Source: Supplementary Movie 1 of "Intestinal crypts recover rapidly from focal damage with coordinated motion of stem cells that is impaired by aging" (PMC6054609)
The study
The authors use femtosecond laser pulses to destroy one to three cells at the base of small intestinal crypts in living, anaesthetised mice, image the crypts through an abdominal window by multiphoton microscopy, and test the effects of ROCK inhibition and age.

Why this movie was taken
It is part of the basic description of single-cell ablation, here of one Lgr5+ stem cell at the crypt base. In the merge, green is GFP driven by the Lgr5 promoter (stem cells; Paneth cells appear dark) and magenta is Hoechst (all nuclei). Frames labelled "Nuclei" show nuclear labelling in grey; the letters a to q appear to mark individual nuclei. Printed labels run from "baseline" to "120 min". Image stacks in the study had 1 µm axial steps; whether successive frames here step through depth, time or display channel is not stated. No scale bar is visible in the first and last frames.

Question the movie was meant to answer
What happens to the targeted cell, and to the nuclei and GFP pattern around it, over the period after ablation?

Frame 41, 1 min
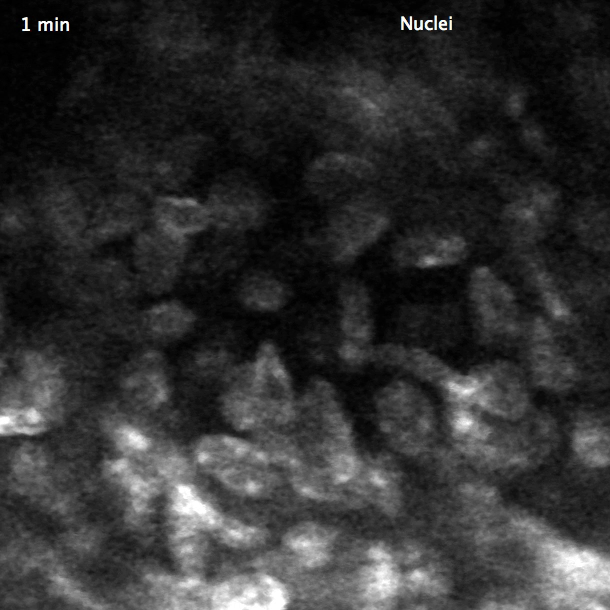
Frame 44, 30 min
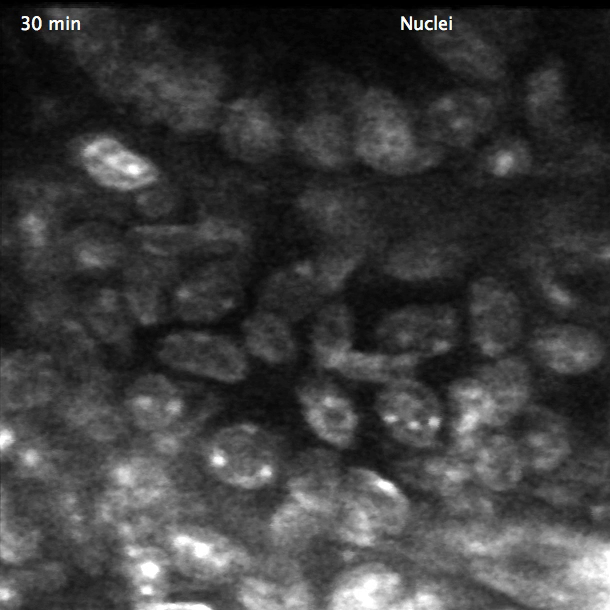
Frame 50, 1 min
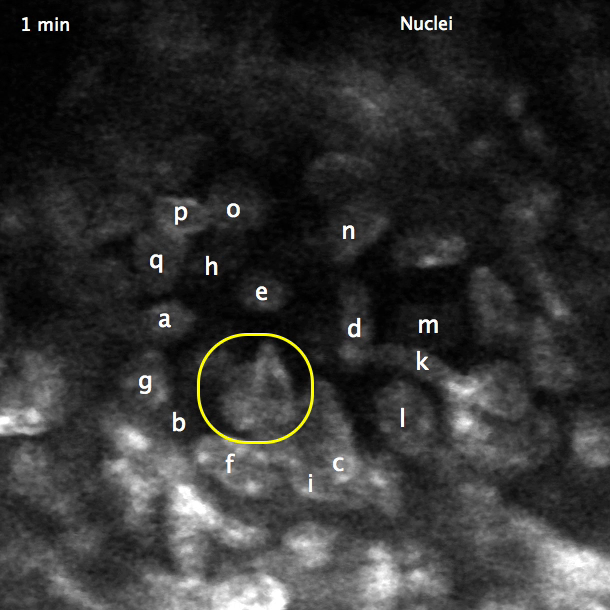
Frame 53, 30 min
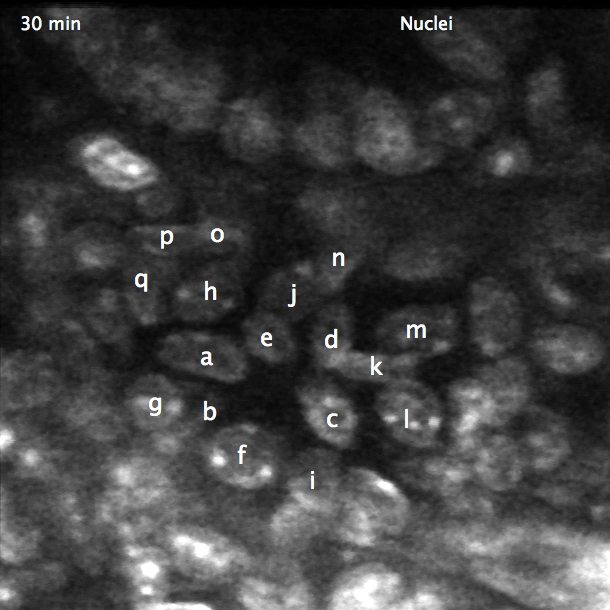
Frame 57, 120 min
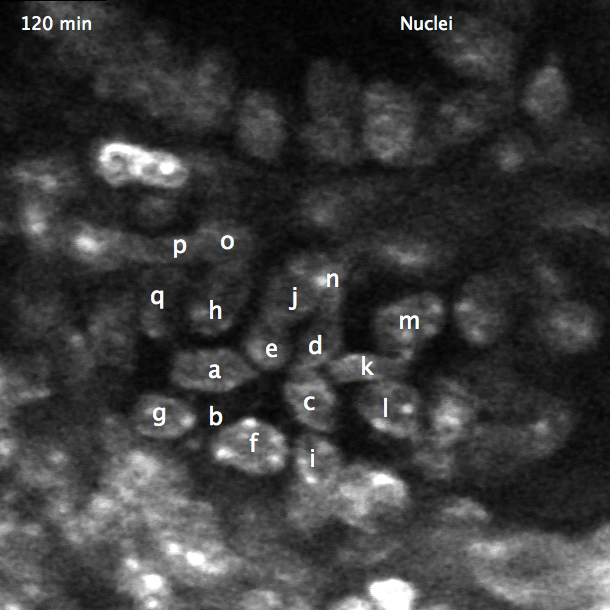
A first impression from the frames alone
One targeted stem cell, but the two flanking Paneth-like cells also seem to leave the crypt-base plane. Seen: two dark profiles without nuclei flank the target at baseline. GFP haze lies over both at 1 min. At 10 min each holds a nucleus with chromocentres, pressed against the condensed remnant. Between 10 and 15 min the nucleus nearer a shifts toward its partner, giving a tight three-body cluster, while the outer ring a, e, d, c has not closed. By 30 min all three bodies are gone. The two dark profiles do not return through 120 min, although other Paneth profiles (f, g, l, m) persist or reappear despite focus changes. Known: Paneth nuclei normally sit basally, below granule-filled cytoplasm. Inference: the two flanking cells may have been lifted toward the lumen and shed with the dead cell, through collateral damage or by being caught inside the closing ring. The closed wound would then be about three cells wide, and long-lived niche cells would be lost along with one stem cell. The alternative is that they were displaced in depth and remain alive.

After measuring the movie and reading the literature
One cell targeted, several nuclei leave together
In one mouse gut crypt, after a laser shot aimed at a single stem cell, at least two whole nuclei beside it gathered with the dead one and left the imaged layer within 30 minutes; whether they were niche (Paneth) cells, and whether they died, was not tested.

One laser focus was aimed at one Lgr5+ stem cell at the base of one mouse crypt. Two flanking nuclei (2 of 2, one event) then gathered with the remnant and left the imaged plane. That is seen. Who they were, whether they died and where they ended is not: it needs full stacks, a Paneth reporter and a death dye, none of which is available here.

At baseline two GFP-poor, Paneth-like profiles flank the target with no nucleus in focus. Stretched contrast reveals a faint blurred nucleus in the left profile before ablation and at 1 min; the centre shows only a weak shadow. At 10 min each place holds a whole nucleus with chromocentres, pressed on a saturated remnant, with two more rounded bodies below. At 15 min three bodies form a tight group. From 30 to 120 min none is in the plane, while lettered ring nuclei remain.

The best reading is a cluster of several cells lifted out together. The paper's figures point that way more than its text. The 10 min debris arrow in Fig. 1g is on the left nucleus. Fig. 1f shows a mean loss to about 83% of an average 28 nuclei in 11 crypts, some five nuclei, though ablations per crypt are not given. Propidium iodide after single-cell ablation covers about 300 µm². Yet text and scheme describe one expelled cell and unaffected neighbours.

Several measurements go the other way. The upper layer shows one round body with a small appendage, not three nuclei. Surroundings match only moderately after 15 min (r=0.54), so displacement in depth remains possible. No GFP septum separates the centre profile from nucleus j, which persists, and the baseline side view shows no clear nucleus in a dark column there; the centre profile may be j's cytoplasm. The extra nuclei could be damaged stem cells that lost GFP. The paper reports that GFP-negative, THG-positive cells neither appeared nor disappeared in 13 crypts. GFP haze at 1 min is not specific.

No other movie exists, and the other supplementary crypts carry no nuclear label. The nearest paper is the source itself. Colonoid ablation shows luminal invagination without neighbour loss in the passages read, and Drosophila EGFR mutants lose non-apoptotic neighbours. What is left as new is narrow: two whole flanking nuclei join the dead cell in this crypt, and at least one may be a Paneth cell. The Paneth claim is a lead, not a finding.

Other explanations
1. Collaterally damaged Lgr5+ neighbours that lost GFP and were pushed into the dark profiles (25%). For: overlapping GFP-positive nuclei lie at the target at baseline; targeted cells lose GFP quickly. Against: blurred nucleus in the left profile before ablation.
2. The dark profiles are the apical parts of cells whose nuclei persist, j for the centre (25%), h or g for the left (15%). For: no GFP septum between j and the centre profile (maximum 34) and only 49 between h and the left, against 100 to 200 for true septa; no clear nucleus in the baseline side-view column. Against: blurred left nucleus. Overlaps with rival 1.
3. Displacement in depth, both cells alive (20%). For: single base projection, modest match after 15 min; THG-positive cells reported neither to appear nor disappear in 13 crypts. Against: only the cluster goes.
4. Temporary excursion of g and j into the cluster and back (5%). For: both weaken at 15 min (g 85 to 30, j 61 to 19). Against: moves of about 9 to 12 µm and return; authors label both elsewhere.
5. Display or splice artefact (under 3%): same bodies in merge and nuclei sections.
The percentages overlap and are not meant to sum to 100.

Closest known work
Nearest: PMC6054609 (source, opened): same crypt, expulsion to the lumen, mean nuclear loss and PI area beyond one cell. What is left as new is only the detail that two whole flanking nuclei join the remnant in this crypt, and the untested idea that they are Paneth cells. PMC8998079 (passages opened): femtosecond single-cell ablation in colonoids, ablated mass invaginates and neighbours fill the gap; no neighbour loss in the passages read. PMC10108703 (passages opened): in Drosophila EGFR mutants apoptotic and non-apoptotic cells are extruded apically and laser wounding spreads damage; same idea, different tissue and a mutant. PMC11472926 (abstract only, not opened): isolated to clustered apoptosis. Searches found no report of Paneth cells carried out with one ablated stem cell; weak evidence of absence.

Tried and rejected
GFP haze at 1 min as a mark of damage: rejected, profile m brightens too. GFP in the two nuclei as identity: inconclusive, GFP/Hoechst ratios of 0.6 to 0.9 overlap Paneth nucleus l (0.6 to 0.8), bleed-through likely. Phase correlation between channels failed at several times. Segmentation split some nuclei, so areas are approximate. Blob contrast at the cluster was contaminated by neighbours. Side view as proof of the centre cell's fate: too coarse, and at baseline it speaks mildly against an own nucleus there. Suppl. Figs 3 and 4 as repeats: no nuclear label.

